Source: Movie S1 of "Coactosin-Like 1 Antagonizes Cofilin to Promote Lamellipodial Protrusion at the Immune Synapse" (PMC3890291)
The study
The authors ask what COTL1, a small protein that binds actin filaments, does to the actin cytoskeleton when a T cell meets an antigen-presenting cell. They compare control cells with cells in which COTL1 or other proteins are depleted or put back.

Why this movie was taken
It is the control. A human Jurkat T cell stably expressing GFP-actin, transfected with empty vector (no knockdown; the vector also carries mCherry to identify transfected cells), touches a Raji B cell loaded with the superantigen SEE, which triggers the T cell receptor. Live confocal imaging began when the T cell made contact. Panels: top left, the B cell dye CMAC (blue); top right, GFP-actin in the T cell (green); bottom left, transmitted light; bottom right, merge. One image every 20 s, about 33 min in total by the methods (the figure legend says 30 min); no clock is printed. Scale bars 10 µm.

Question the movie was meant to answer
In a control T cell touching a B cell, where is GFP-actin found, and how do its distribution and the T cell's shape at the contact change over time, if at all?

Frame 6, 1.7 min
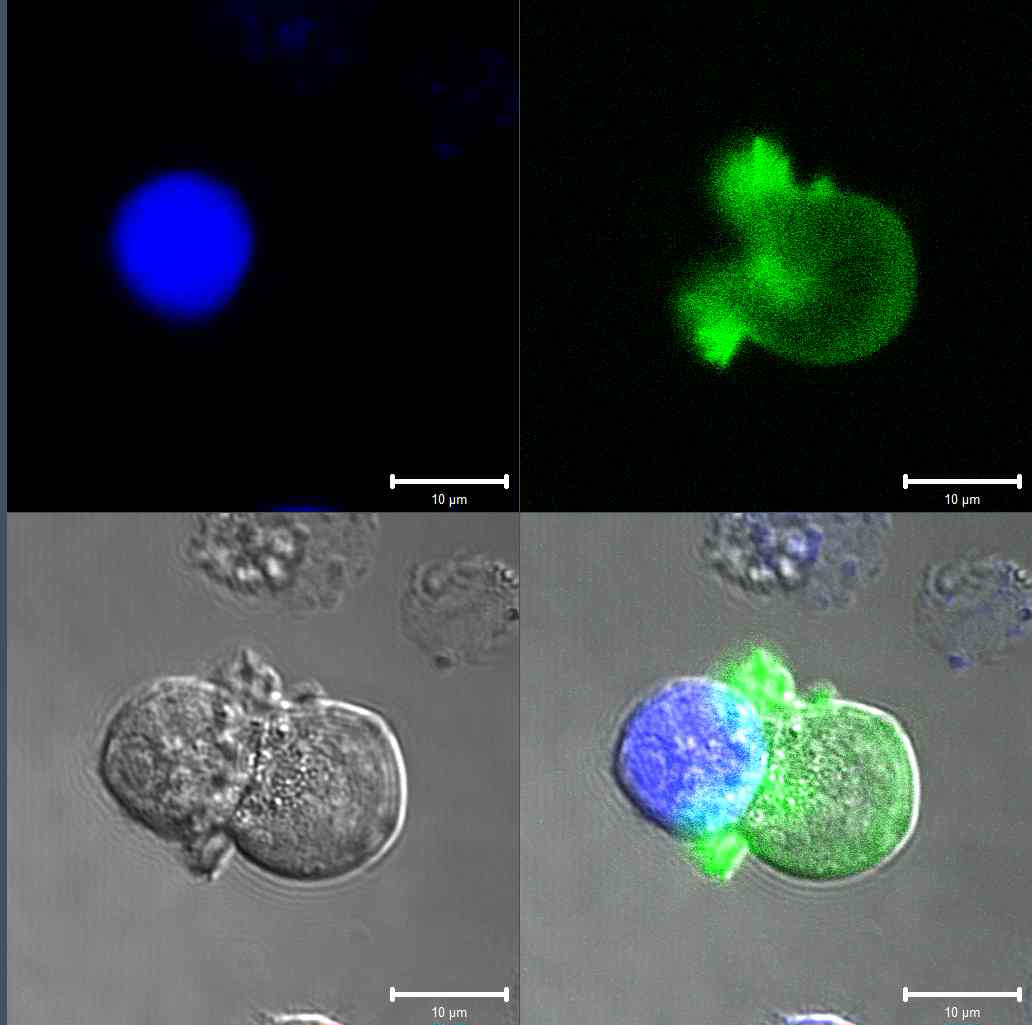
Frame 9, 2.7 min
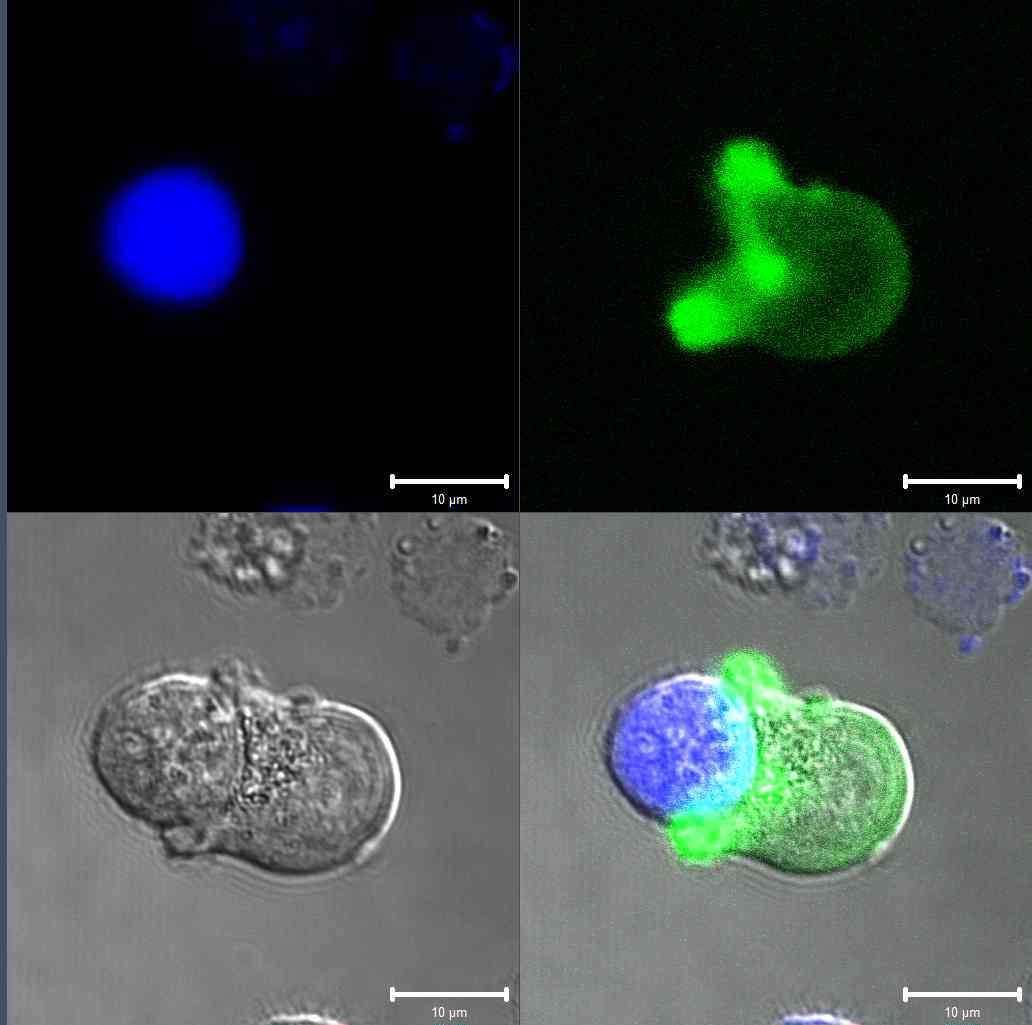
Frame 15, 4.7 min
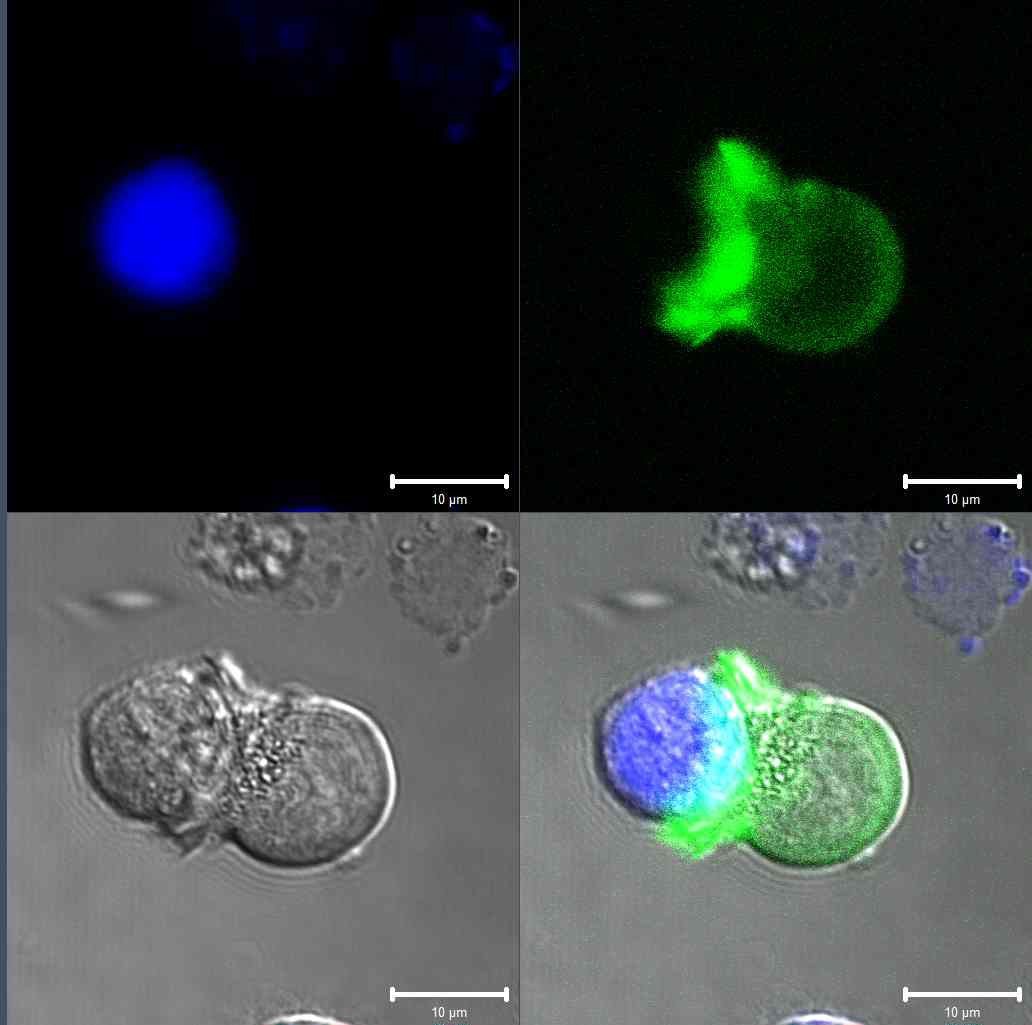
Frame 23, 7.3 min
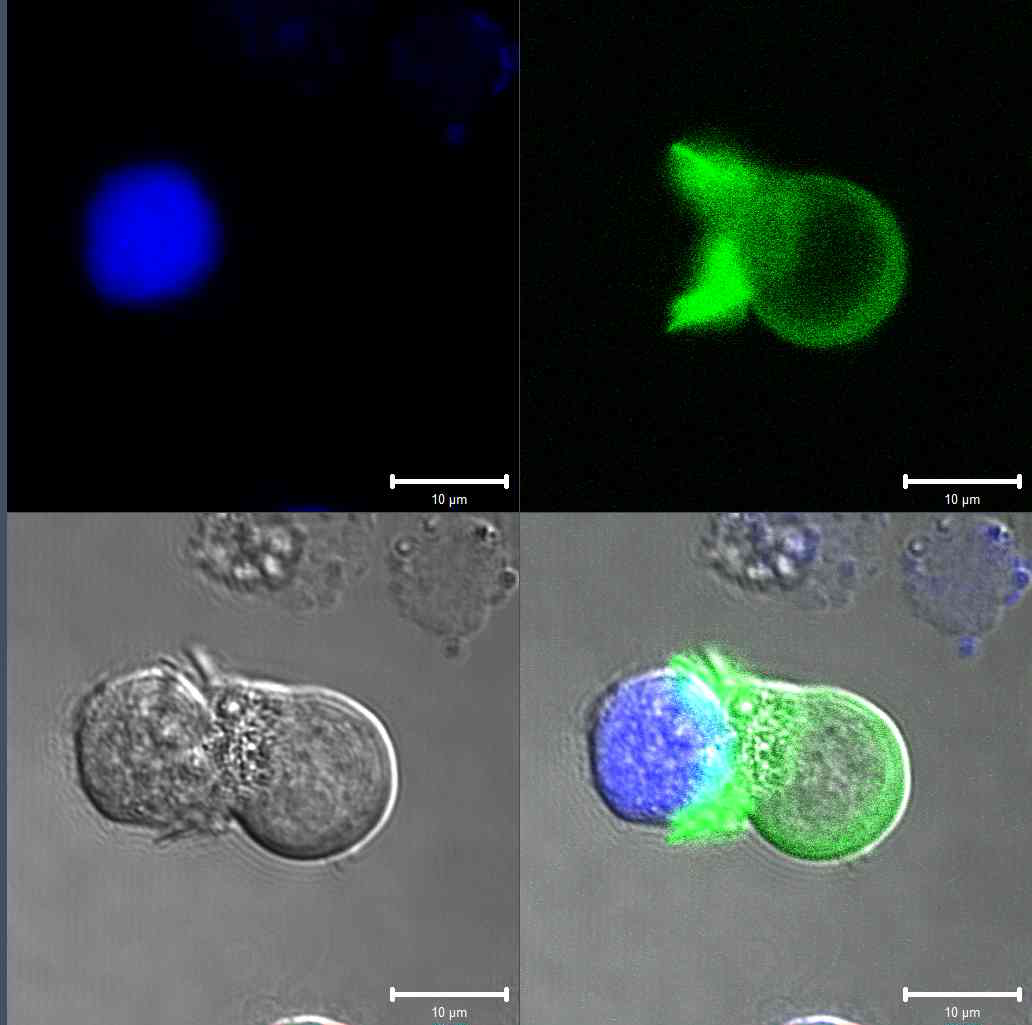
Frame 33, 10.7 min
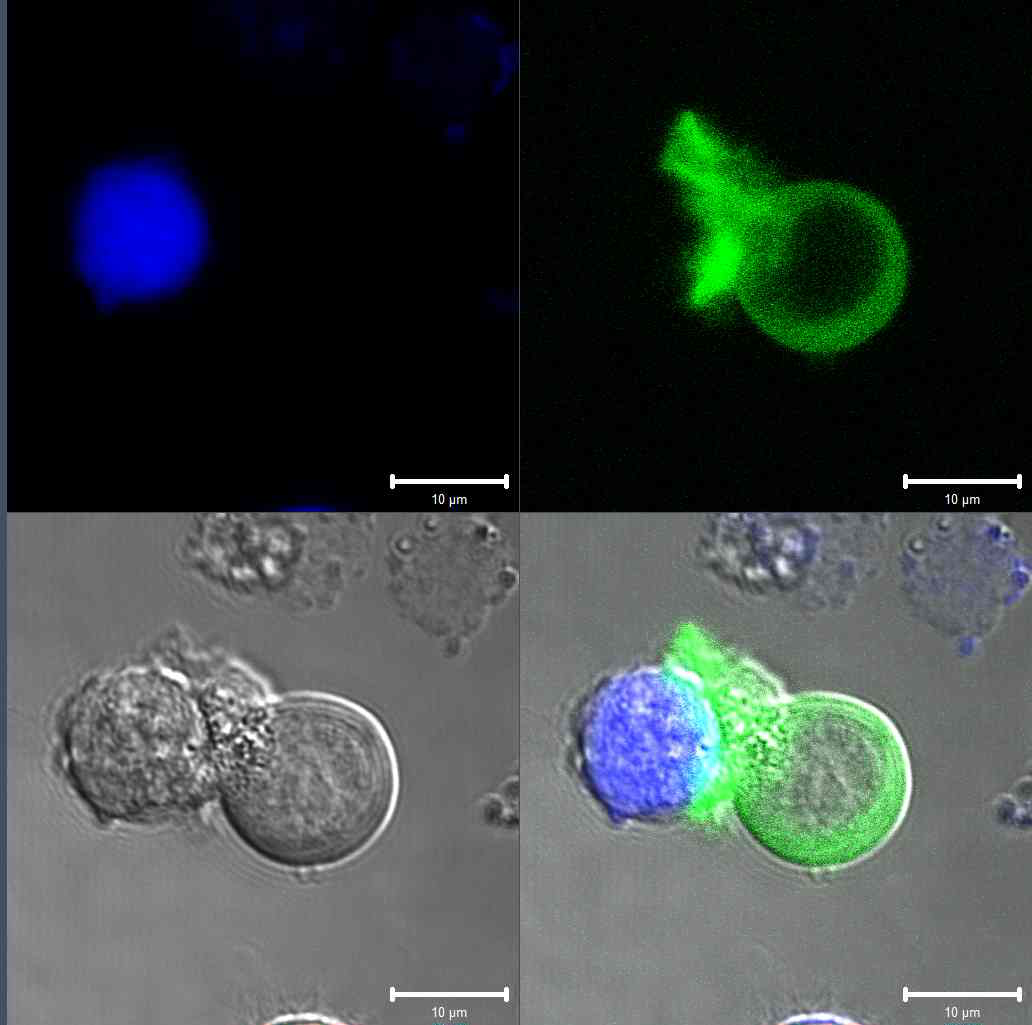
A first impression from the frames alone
The synapse may be built around one long-lived actin focus rather than a repeatedly clearing ring. Frames: a GFP-actin focus appears behind the contact at 1.7 min, condenses by 2.7 min and presses against the B cell by 4.7 min. A dense mass then stays within about 2 µm of the same place through 6.3, 8.3, 9.3, 10.7 and 12 min, while both flank protrusions extend, fork and withdraw around it. The 'gap' at 6-9.7 min lies between this mass, which has joined the lower lobe, and the upper lobe. The later plate forms over it and the final plug ends nearby. Inference: the notes treat the focus, band, wedge and plate as successive states, but one persistent core with transient lamellipodia beside it fits as well. The core would decide where the last adhesion survives. From other work, T cells make Arp2/3-dependent foci and invasive protrusions at synapses as well as a peripheral ring. Continuity across sampled frames and saturation are the weak points.

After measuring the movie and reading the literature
Lasting actin patch, but no proven synapse core
In one T cell, a dense actin patch forms off-centre at the contact with a B cell about two minutes in and that spot stays bright for about 16 minutes, but the movie cannot show that it is one lasting structure or that it decides where the last attachment remains.

First, what could not be tested. Whether this is one structure, and whether it organises the synapse, needs a 3D view, unclipped intensities, photoconversion and B-cell rotation; none was available or measurable. Everything below about the focus is 1 of 1 control cell.

The observation is largely real. At contact, actin covers most of the face; within 40 s the middle clears. At 1.3-1.7 min a new accumulation appears off-centre, separate from both flank protrusions, and is bright by 2.7 min. The frame-by-frame kymograph that the first reader asked for shows no break: 20-25 degrees is the only position that holds 220 grey levels for 48 consecutive frames, to about 18 min. The gap at 6-8 min does lie between this mass and the upper lobe. Repeated frames are excluded, and the focus is visible before it clips.

Three findings limit the 'core'. Its brightest point is not fixed: it moves about 2 um into the lower lobe at 4.7-6.3 min and returns. From about 12 min the contact is a near-uniform plate with a third or more of its bright pixels clipped, so a core inside it cannot be followed. After 18 min the original site loses actin faster than its neighbour, and the plug ends 1.5 um from it, against 0.5 um from the plate's midpoint. This last point is weak: a B-cell rotation of 9-13 degrees, which texture tracking cannot exclude before about 8 min, would bring plug and focus within about 0.5 um.

A core is not required in every pair. In 2 of 4 other T-B movies, COTL1-depleted S2 and WT-rescued S3, edge bands converge with a dim middle beforehand. In 1 of 4, the double knockdown S10, an off-centre band persists; the fourth, S9, was viewed only. These are single cells of different genotypes.

The most economical reading is an accumulation that is swept into a plate which then narrows. That its actin is renewed, and that tight contact places it, are inferences. A section through a tilted ring or lamellipodial base remains possible.

The source paper describes accumulation, lamellipodium for up to 10 min and retraction to a band. Fig 3E shows this cell and the mass unremarked; Fig 6C plots total area only; Fig S1 has no actin images. Early deep actin at T:APC contacts and WASP-dependent foci that turn over while sustaining synapses are already known. What remains is one off-centre site lasting 16 min in one cell: a modest case of a known kind.

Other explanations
1) One long-lived core that organises the synapse and fixes the last adhesion (first reader). For: 48 unbroken frames at 20-25 deg and only there; transient flanks; plug possibly at the same B-surface site if the B cell rotated -9 to -13 deg. Against: maximum wanders about 2 um; no core resolvable in the plate; 1.5 um offset if no rotation; S2 and S3 (2 of 4) narrow without one. Organising role untested. About 0.2.
2) Section through a tilted or folded ring, or base of the lower lamellipodium. For: one plane shown; GFP overlaps the CMAC cell as a cyan crescent; the mass fuses with the lower lobe at 5-7 min; face-on ring in S5. Against: at 1.7-3 min the focus is separate from both lobes and 0-0.7 um behind the B edge. Not testable without 3D. About 0.2.
3) Display saturation or repeated frames as the whole cause. Against: the focus is seen at 180-245 before clipping, no repeats. But clipping can hide structure in the plate (32-42% of bright pixels). Under 0.05.
4) Soluble GFP-actin in crowded cytoplasm. Against: focus 240-254 against about 110-150 elsewhere at the contact in frames 9-12; no soluble marker is shown in this movie. About 0.05.

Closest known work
PMC3890291 (opened): same cell and same overall sequence; the persistent site is shown in Fig 3E but not discussed.
Nearest other paper, PMC4523204 (opened, passages): in T:APC pairs actin extends several um into the T cell in the first minutes, with a peripheral ring and cortical actin alongside. Differs: interface-wide, transient, murine primary T cells.
PMC4355629 (opened, passages): WASP-dependent actin foci at TCR microclusters, also examined at T cell-APC interfaces. Same: actin built de novo beside lamellipodial actin. Differs: many small foci, not one mass several um wide.
PMC7049817 (opened, passages): foci continuously nucleate and dissipate while sustaining the synapse. Differs: no single lasting core.
PMC6499072 (opened, passages): synapses with SEE-pulsed Raji cells gain cortical actin, then lose central actin. Differs: here the centre refills.
PMC7890359 (abstract only): reviews that gain-then-loss.
Left as new: only the 16-min duration of one off-centre bright site in 1 cell.

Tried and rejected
Max-over-radius kymograph saturates and mixes flank tips with contact, so a shell at the B edge was used. First panel offset of 516 px corrected to 513 px from the scale bars. B-cell rotation from transmitted-light texture: control worked, but correlation before frame 25 is too low to use. B-edge indentation at the focus: CMAC edge too affected by fading and blur. My first-draft claim that the plug's nearness to the plate midpoint counts against a core was narrowed, because modest rotation reverses it. Cross-movie ray maxima are good for band shape only.

